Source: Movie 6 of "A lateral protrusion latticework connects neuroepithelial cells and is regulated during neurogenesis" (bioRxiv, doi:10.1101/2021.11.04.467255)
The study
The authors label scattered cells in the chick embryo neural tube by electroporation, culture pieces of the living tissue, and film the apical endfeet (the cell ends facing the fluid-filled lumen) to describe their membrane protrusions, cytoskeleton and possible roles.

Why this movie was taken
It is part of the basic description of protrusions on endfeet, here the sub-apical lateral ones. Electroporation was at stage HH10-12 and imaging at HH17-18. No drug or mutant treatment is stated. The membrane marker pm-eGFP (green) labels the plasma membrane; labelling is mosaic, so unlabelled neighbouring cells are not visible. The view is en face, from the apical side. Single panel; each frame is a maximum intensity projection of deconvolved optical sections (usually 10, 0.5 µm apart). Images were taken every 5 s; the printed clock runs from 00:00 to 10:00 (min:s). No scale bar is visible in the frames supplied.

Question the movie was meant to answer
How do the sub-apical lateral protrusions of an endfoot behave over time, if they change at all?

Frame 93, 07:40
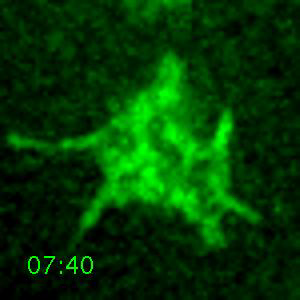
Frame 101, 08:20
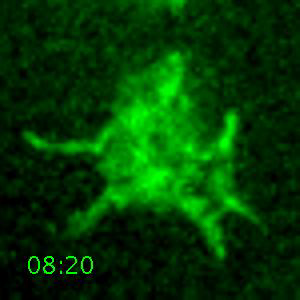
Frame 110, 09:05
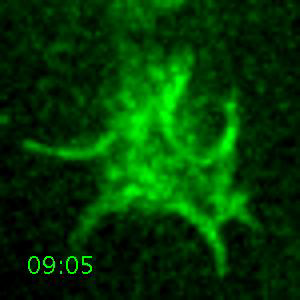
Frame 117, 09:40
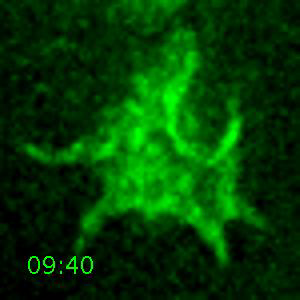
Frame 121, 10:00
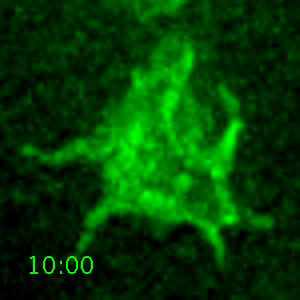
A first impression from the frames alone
The endfoot forms a rounded cup with two curved arms, with faint membrane inside the hollow. Seen: a strand at the spike's base becomes a smooth continuous arc by 09:05, joining the inner edge of the thick protrusion to the spike. It recurs until 09:45, and faint pm-eGFP lies inside the hollow, including a soft patch at 09:40. By 10:00 the spike's thin tip bends inward, so the outline encloses more of a circle, even as the arc breaks up. Inference: the endfoot may partly wrap a rounded unlabelled object, such as a neighbour's endfoot or a cell rounding for mitosis at the lumen (mitosis at the apical surface is established for this tissue). The hollow's signal could be a thin sheet over or under that object. Cup-like engulfment is a remoter option. A tensioned concave edge between two adhesions needs no object at all.

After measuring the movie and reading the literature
Cell endfoot forms a cup, probably around neighbour
In one filmed cell lining the embryonic chick spinal cord, the foot forms a round cup about 3 micrometres across, probably because its side protrusions curl around an unlabelled neighbouring foot, a behaviour the same paper already describes.

What could not be tested comes first: nothing in Movie 6 labels the object in the hollow, and the projection hides depth. Cause and contents are therefore inferred. The evidence is one cup on one endfoot.

Neuroepithelial endfeet are packed like paving stones. In mosaic tissue the dark space beside a green endfoot is not empty: it holds unlabelled neighbours (inference from tissue packing).

The cup is there. From about 07:40, slightly earlier than the first reader said, the border between the thick protrusion and the spike becomes a bright smooth arc. Circle fits in seven frames from 103 to 121 give a steady radius near 33 px and about half a circle. The same border earlier (55-77 px) and the lower border (72-92 px) were shallower. With the figure's bar the cup is about 2.8 um across.

Faint membrane in the hollow is also real: 82 grey levels against 38-39 outside the spike. But it did not arrive late. The left part was always inside the projected outline, and the middle filled mostly in the first five minutes. The arc appears inside the older footprint, as expected if arc and sheet lie at different depths (inference).

Four of five other movies show rounded hollows bordered by curved arms; Movie 20 does not. In Movie 7, a z-stack, a filled endfoot in some slices gives way a few frames deeper to two arms around a round hollow. In Movie 10 faint green membrane lies inside a green arc, but the magenta line there may be another cell's protrusion, so it does not identify the contents.

An unlabelled neighbour's endfoot remains the best explanation, at 0.7. Against it, 2.8 um is at the rare small end of endfoot diameters (about 3%), and Movie 13's hollow is twice as wide. A dividing cell seems too large (established knowledge). Engulfment has no support. Line tension may shape the arc, as in cultured cells (PMC8391736), and would be compatible with a neighbour.

The source paper already states that lateral protrusions extend around neighbouring endfeet and draws it; Fig. 2F prints this cup at 9'15". The journal version, PMC8995095, is the nearest known work. Only the tightening of one border, with a sheet overlapping the hollow, goes unmentioned. The finding is sound but largely ordinary. The decisive test is the raw z-stack, or neighbours labelled in a second colour with N-cadherin.

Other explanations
1. Tensioned concave edge as the main cause of the arc: 0.18. For: circular arcs follow from line against surface tension and radius grows with spanning distance (PMC8391736), which fits the wider lower edge. Against: the arc reaches about a semicircle and the spike runs beyond it; weak, because end points were set by hand. In packed epithelium a neighbour should occupy the space anyway, so this rival concerns mechanism. No tension or myosin data here.

2. Rounded mitotic neighbour: 0.05. Against: 2.8 um is far below a dividing cell body, usually around 10 um (established knowledge), and radius is steady over frames 103-121. A small cap of such a cell in the imaged plane is not excluded; no nuclear label.

3. Engulfment: 0.02. Against: open at the upper right, stable in size, nothing internalised in view. The movie ends at 10:00, so later closure is unseen.

4. Arc as a chance overlap of separate structures in projection: 0.05. Against: it persists for more than 20 frames. Registration shifts up to 6 px and halo cannot make it.

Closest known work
Nearest: PMC8995095, the journal version of this paper (opened at keyword passages): same cells, same behaviour, protrusions extending around the curvature of neighbouring endfeet. Left as new: only the tightening of one border and the sheet overlapping the hollow, in 1 endfoot.
PMC11789279 (opened at keyword passages): mouse spinal cord progenitor protrusions reach beyond neighbours all along the cell; no cup in those passages.
PMC8391736 (opened at keyword passages): concave circular actin arcs between adhesions in cultured U2OS cells, radius tied to spanning distance; same edge geometry, no tissue or neighbours.
PMC10173786 (search opening only): lamellipodia-like protrusions at MDCK junctions; related to the faint sheet.
Shinoda 2018 (mouse cortex) is cited by the source as similar; not found in the search and not read.

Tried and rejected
- Automatic ridge tracing failed in frames 88-89 and took other paths in 97-100; not used for the radius.
- Halo of the spike as the source of hollow signal: tested at matched distances and rejected. Halo of the brighter left body was not separately modelled.
- "Membrane enters the hollow late": rejected.
- Movie 13 glow as a sheet: broad and fading (95 to 73, background 31-37); not used.
- Movie 8 hollow as a sheet: 36-50 against 17-24 between cells, but halo from the close surrounding arms was not excluded; not used.
- Movie 10 as proof of a labelled neighbour inside the cup: dropped, because the magenta line may belong to another cell's protrusion.
- Movie 20 as a no-cup control: not a true negative, since unlabelled neighbours lie there too.

